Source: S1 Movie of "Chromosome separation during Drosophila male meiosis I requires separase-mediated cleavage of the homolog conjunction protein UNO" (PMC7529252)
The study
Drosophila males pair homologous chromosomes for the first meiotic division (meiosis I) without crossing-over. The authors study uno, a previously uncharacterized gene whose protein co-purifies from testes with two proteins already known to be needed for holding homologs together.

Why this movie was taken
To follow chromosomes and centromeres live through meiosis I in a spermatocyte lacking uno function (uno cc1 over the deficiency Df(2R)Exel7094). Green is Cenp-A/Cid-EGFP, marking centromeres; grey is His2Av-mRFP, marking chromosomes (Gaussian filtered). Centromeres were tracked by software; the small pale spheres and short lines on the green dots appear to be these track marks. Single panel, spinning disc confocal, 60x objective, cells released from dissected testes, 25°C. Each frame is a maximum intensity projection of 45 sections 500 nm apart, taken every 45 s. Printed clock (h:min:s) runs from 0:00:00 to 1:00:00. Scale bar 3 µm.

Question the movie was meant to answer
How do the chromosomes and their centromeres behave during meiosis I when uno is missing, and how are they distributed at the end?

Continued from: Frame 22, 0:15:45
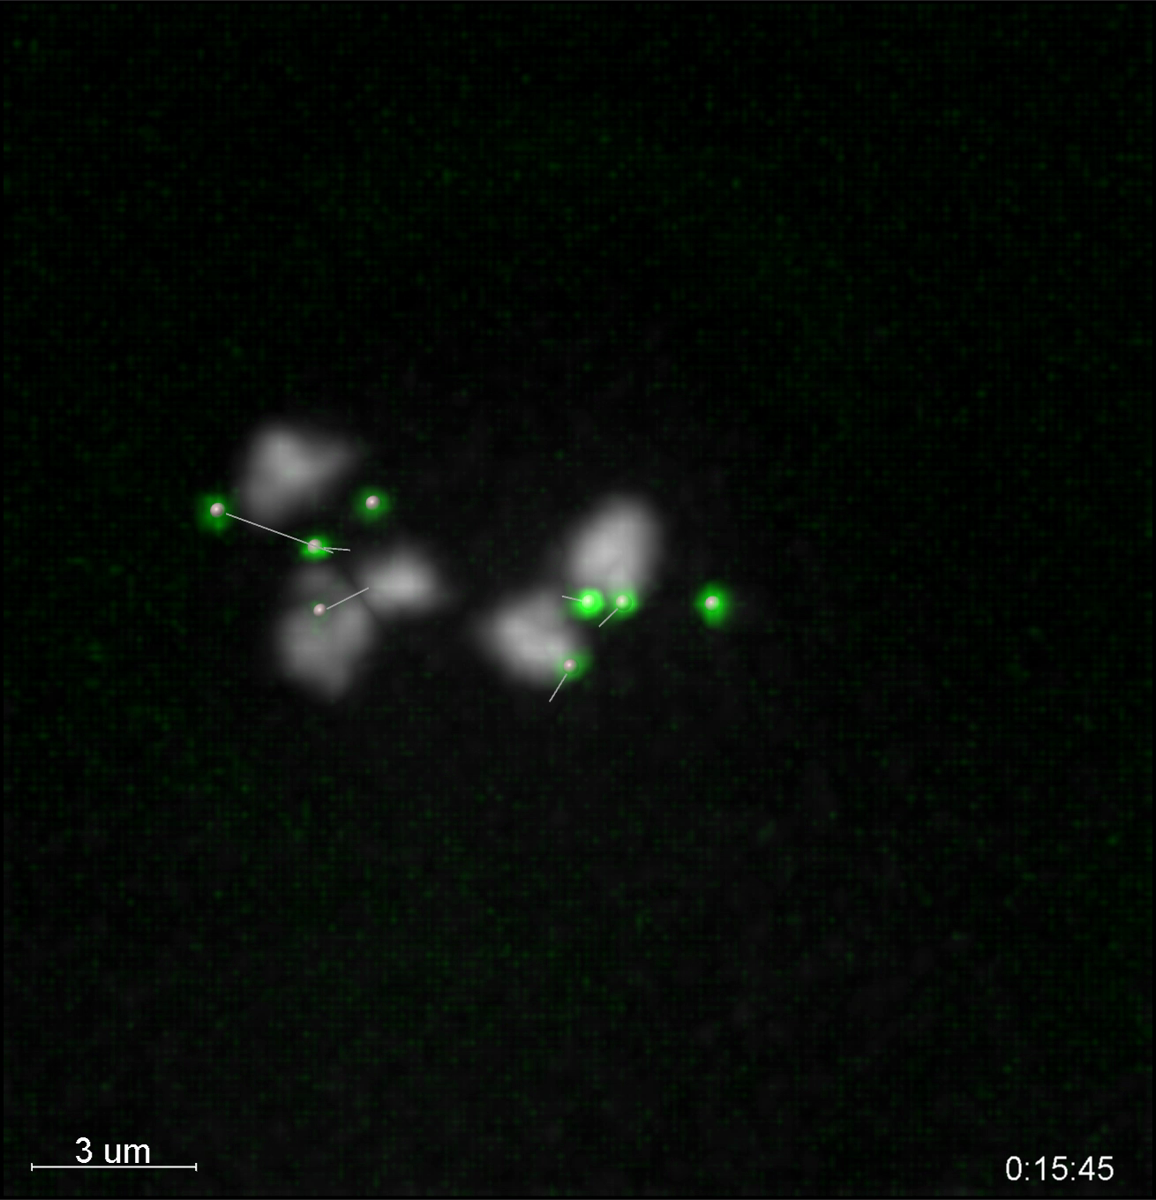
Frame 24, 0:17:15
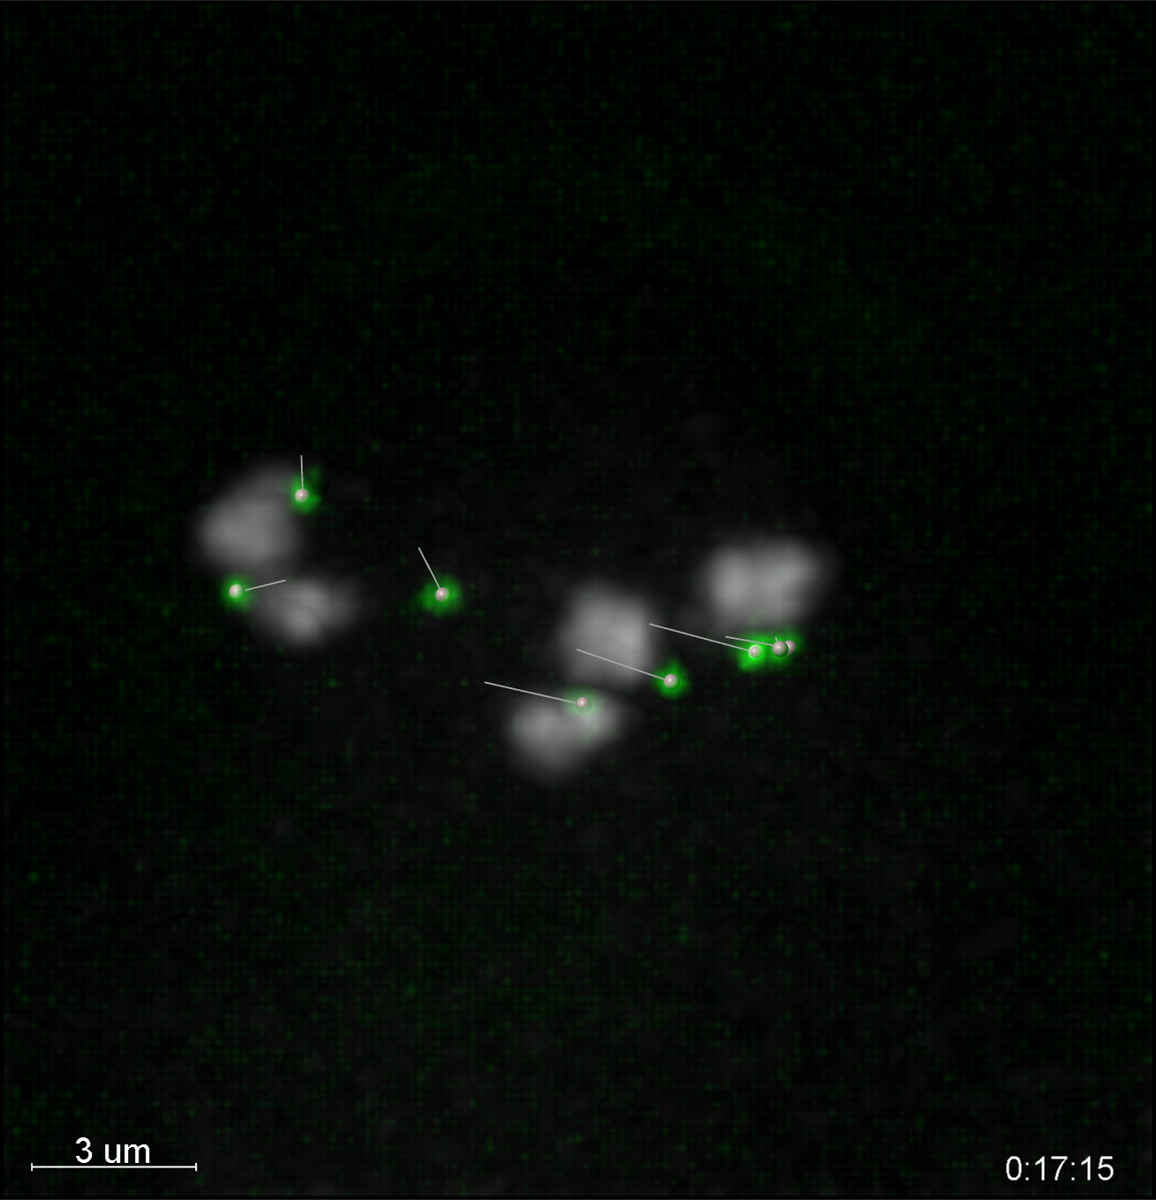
The chromosomes are still changing sides, so the two groups were not the product of anaphase I. By 0:16:30 a compact mass with a single Cid signal, probably an autosome, leaves the left group and joins the right one, its tracked centromere covering nearly 4 µm in 45 s. Cid signals therefore go from four and four to three and five. A bivalent under opposed tension could not lose one homolog this way. The likely cause is an unpaired chromosome releasing one pole's microtubules and being caught by the other's.

The mass it leaves behind is probably the X. It holds only about an eighth of the visible His2Av, against roughly a fifth in the autosome above it, and its centromere sits just clear of the bright chromatin. The X carries its His2Av mainly in the arm far from the centromere (PMC5957430).

Other attachments also look unstable. The upper left autosome's centromere swings from its outer to its inner side, while a centromere with no visible chromatin, probably a fourth, drifts about 2 µm into the gap.

On the right, the outermost mass moves further out and appears two-lobed, with three crowded centromeres beneath it. Its bright chromatin suits another autosome, joined by the faint Y and a fourth. Eight tracked signals still give no sign of sister separation.

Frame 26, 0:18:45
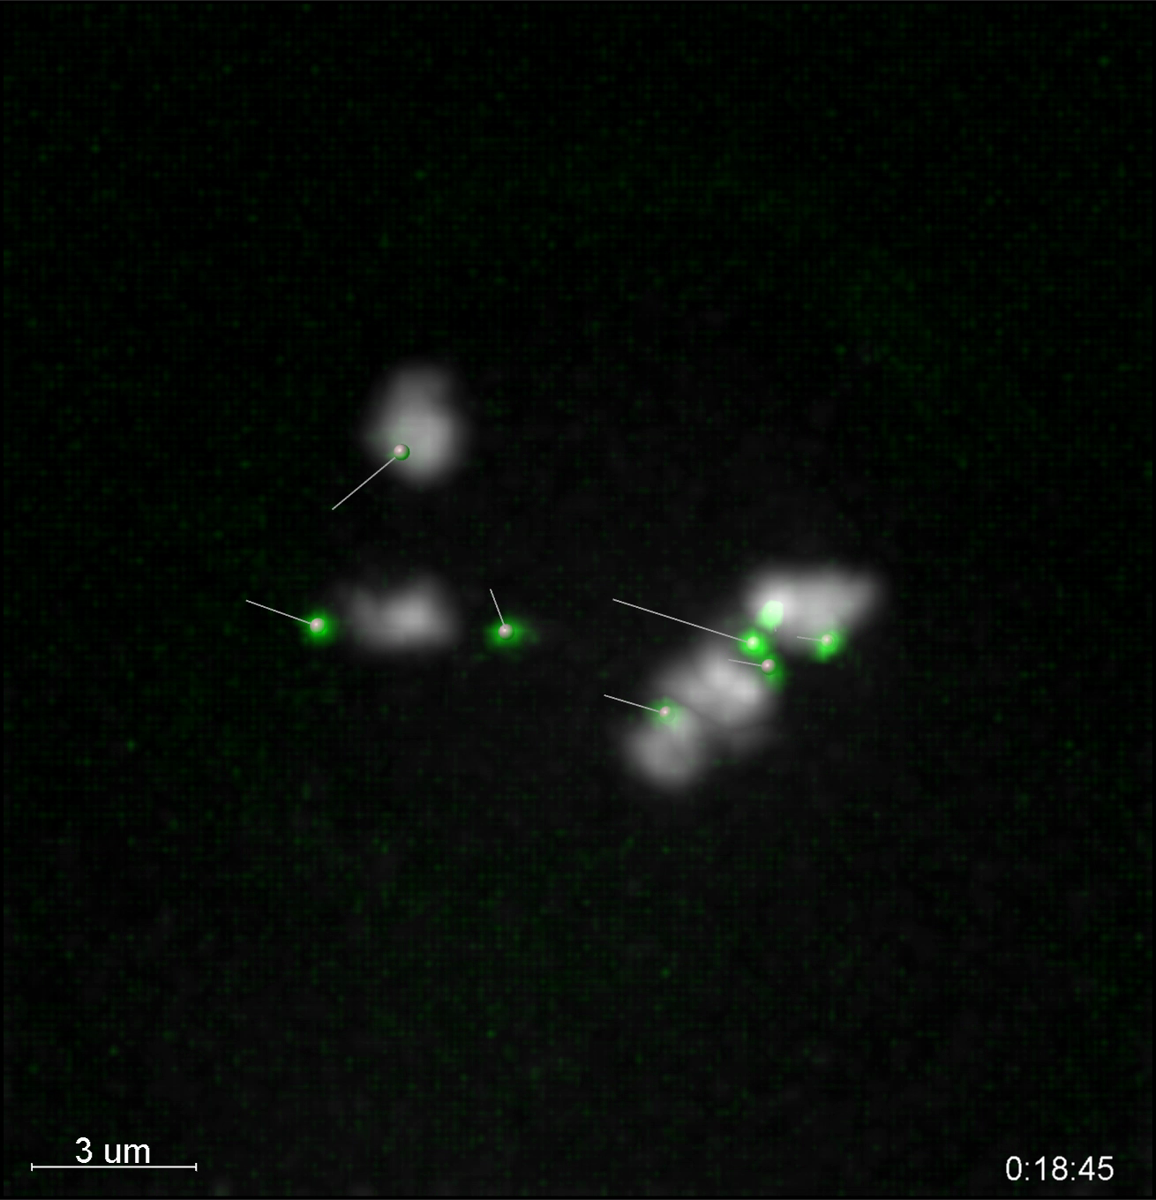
The chromosomes remain in an unstable prometaphase I, and the presumed fourth chromosomes show most clearly that they are unlinked. One Cid signal with almost no visible chromatin shoots about 3 µm out of the right-hand cluster into the gap by 0:18:00, then is back by 0:18:45. For a moment it lies about 2 µm from the other lone centromere, but the two do not join. Its kinetochore was probably caught briefly by microtubules from the opposite pole.

The two left-hand chromosomes also part: the upper autosome swings up and inward, and its centromere now lies on its lower edge. The presumed X below keeps its centromere at its outer end, joined to the bright chromatin only by a faint stalk, as if pulled poleward. The two are not homologs, and each clearly moves alone. The X's inward shift matches the right group's shift, so it is probably drift of the whole assembly.

On the right, two single-centromere masses, probably autosomes, now touch the two-lobed one, which keeps two centromeres: probably its own and that of the Y, whose chromatin hardly shows. X and Y would then already lie on opposite sides, each free of the other. Cid signals remain three and five, with no sister separation.

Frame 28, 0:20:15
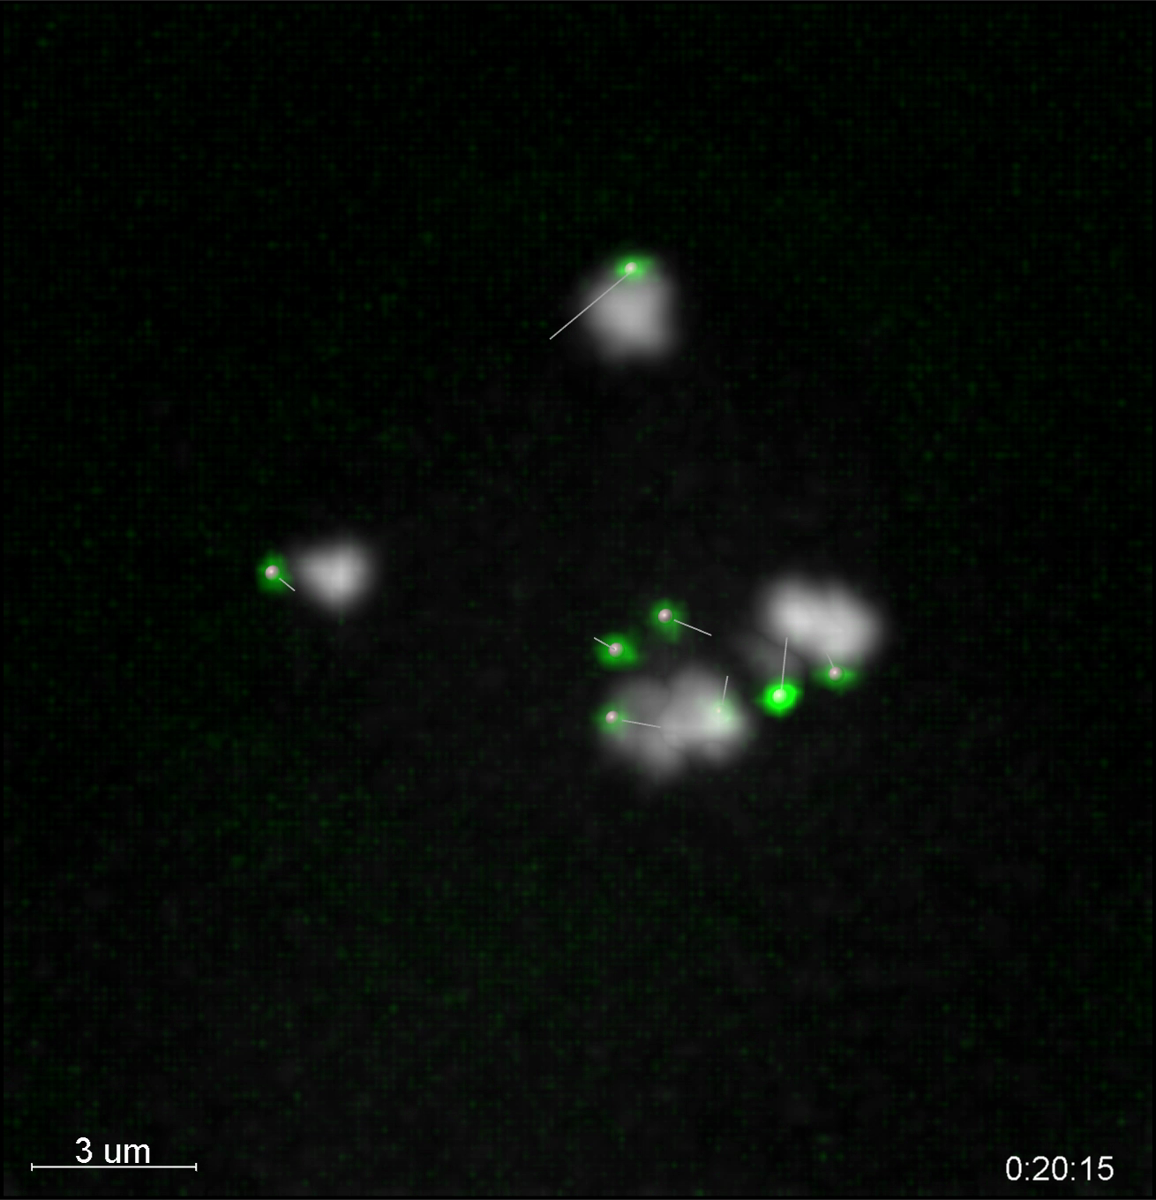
The unlinked chromosomes are still being captured and released one by one, and now no two-sided division of the set remains. The upper left autosome travels about 5.4 µm, faster in the first 45 s, away from both the presumed X and the right group. Its Cid signal flips from the lower edge to the leading edge, so its kinetochore was probably recaptured and pulled toward a new site. The X stays behind with its centromere outermost. Three directions of pull weaken my earlier reading of two groups near opposite poles; the unlabelled spindle may be tilted or disorganised.

The presumed fourths come from opposite sides to about 1 µm apart but do not merge, so this is proximity, not pairing. Two autosomes touch with their centromeres at opposite ends, like a bivalent, but one joined only around 0:16:30, so chance contact is likelier. Beside the third right-hand autosome, the brightest Cid signal is pulled out on a faint chromatin neck. This is probably the Y, which has the strongest Cid signal and very little His2Av (PMC5957430). Eight signals persist, so sisters probably remain joined.

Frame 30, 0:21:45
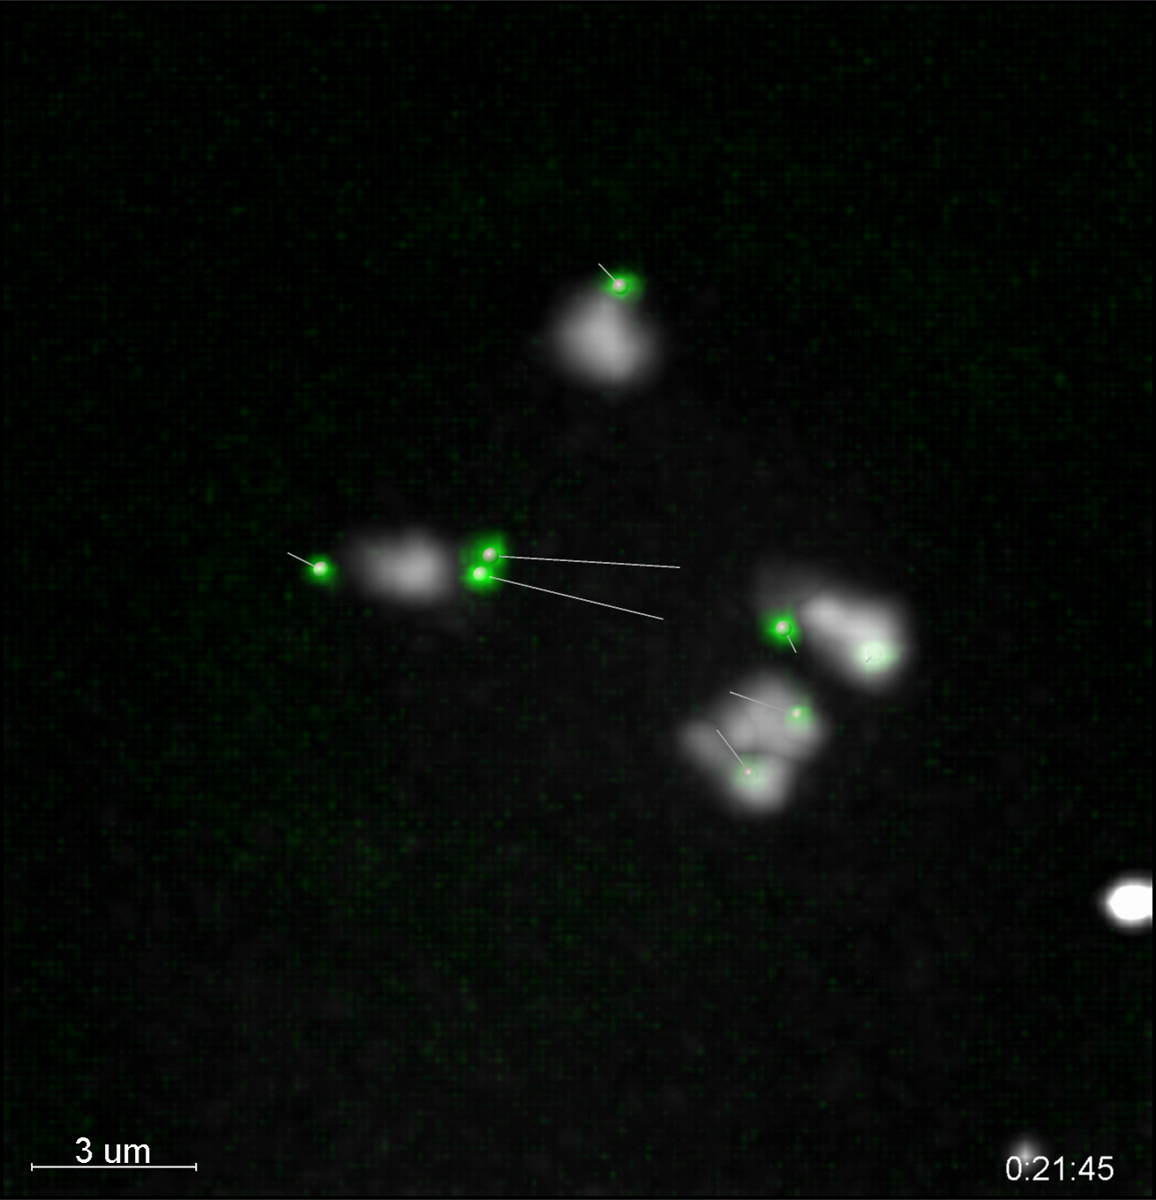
The presumed fourth chromosomes have probably been caught from the same side: they travel together, whereas linked homologs should be pulled apart. They are still about 1 µm apart at 0:21:00. In the next 45 s both Cid signals move about 3.5 µm on nearly parallel paths, ending almost touching beside the presumed X. Capture by microtubules from one pole would explain this without pairing. A residual link cannot be excluded, but their earlier separate excursions argue against a lasting one.

The two touching autosomes now look less like a bivalent. By 0:21:00 the inner centromere crosses nearly 2 µm to lie beside the other, losing the opposed arrangement, and both then shift again as the lobes rearrange.

The X's chromatin moves inward while its centromere stays outermost, and the upper autosome barely moves, perhaps holding a stable attachment. The presumed Y's bright centromere retracts toward the neighbouring autosome, with a faint patch of chromatin beside it. Eight signals remain, with no visible sister separation or anaphase.

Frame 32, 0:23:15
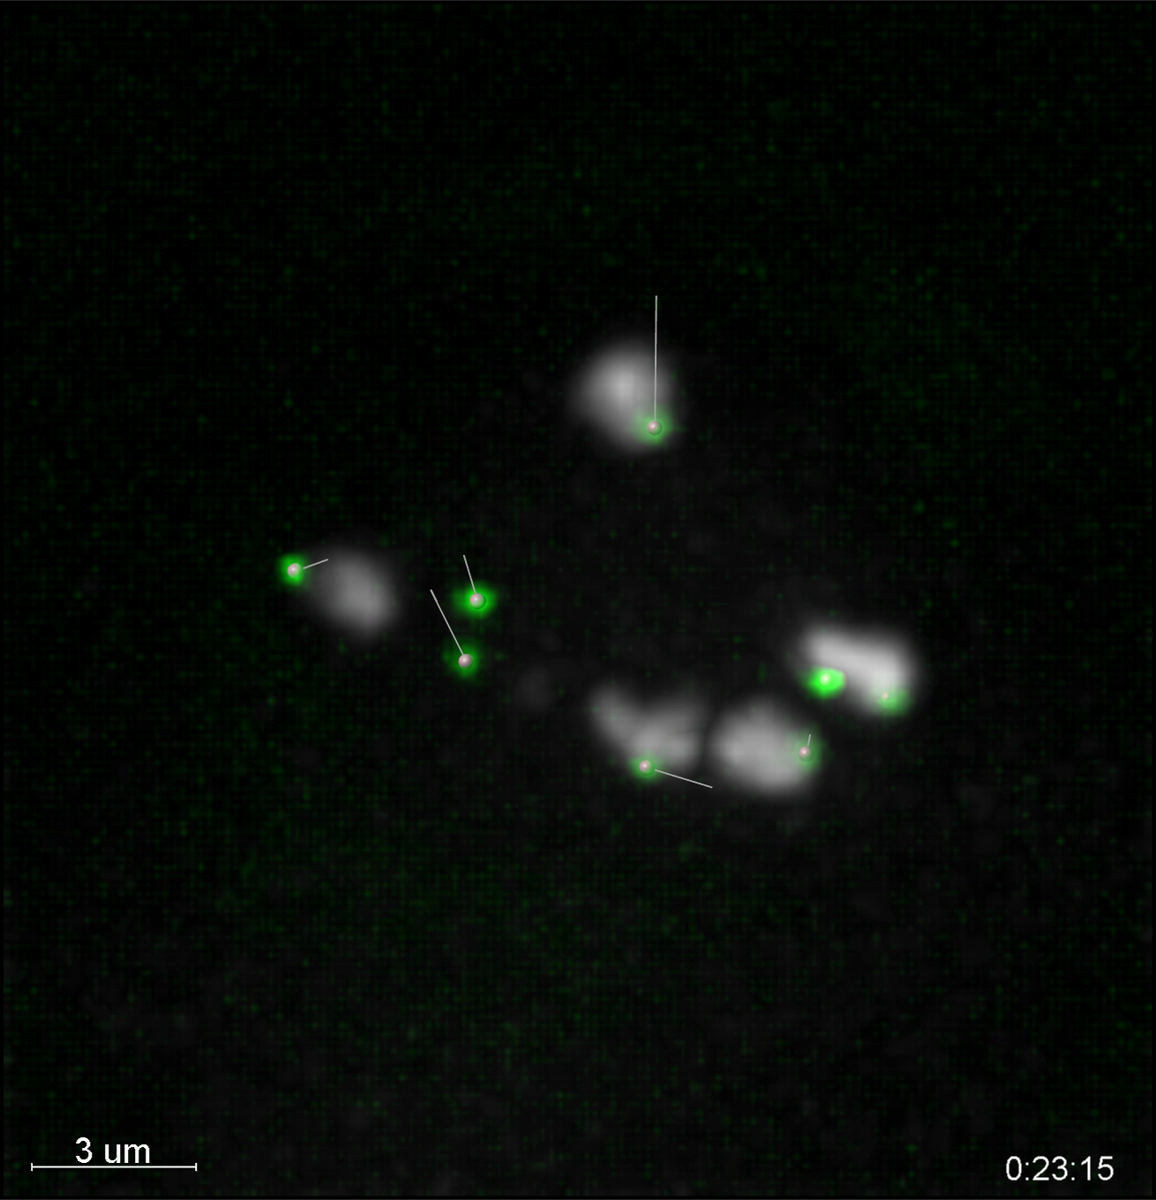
The four large autosomes now lie as four separate bodies, strong evidence that none is held to a homolog, and the smaller X lies apart as a fifth. The two autosomes that were touching come apart by 0:23:15 with no visible chromatin bridge. One opens into a V with its Cid signal near the apex, as expected when a two-armed autosome is pulled by its centromere and its arms trail. The other keeps its centromere on the far side.

The upper autosome's centromere stays outermost until 0:22:30, then drops about 2.4 µm to the inner edge while its chromatin follows by only about 1 µm. That corrects my suggestion of a stable attachment; its kinetochore was probably released and recaptured from another direction.

The presumed fourths separate to about 1 µm and leave the X, still moving roughly together, so a shared pull remains likelier than a tight link. The fourth autosome, at the far side of the set from the X, has two centromeres along one edge: its own and probably that of the Y. The X holds about a tenth of the visible His2Av, half as much as an autosome, and sits about 10 µm from the Y, so no link joins the sex chromosomes. Eight signals persist, with no visible sister separation.

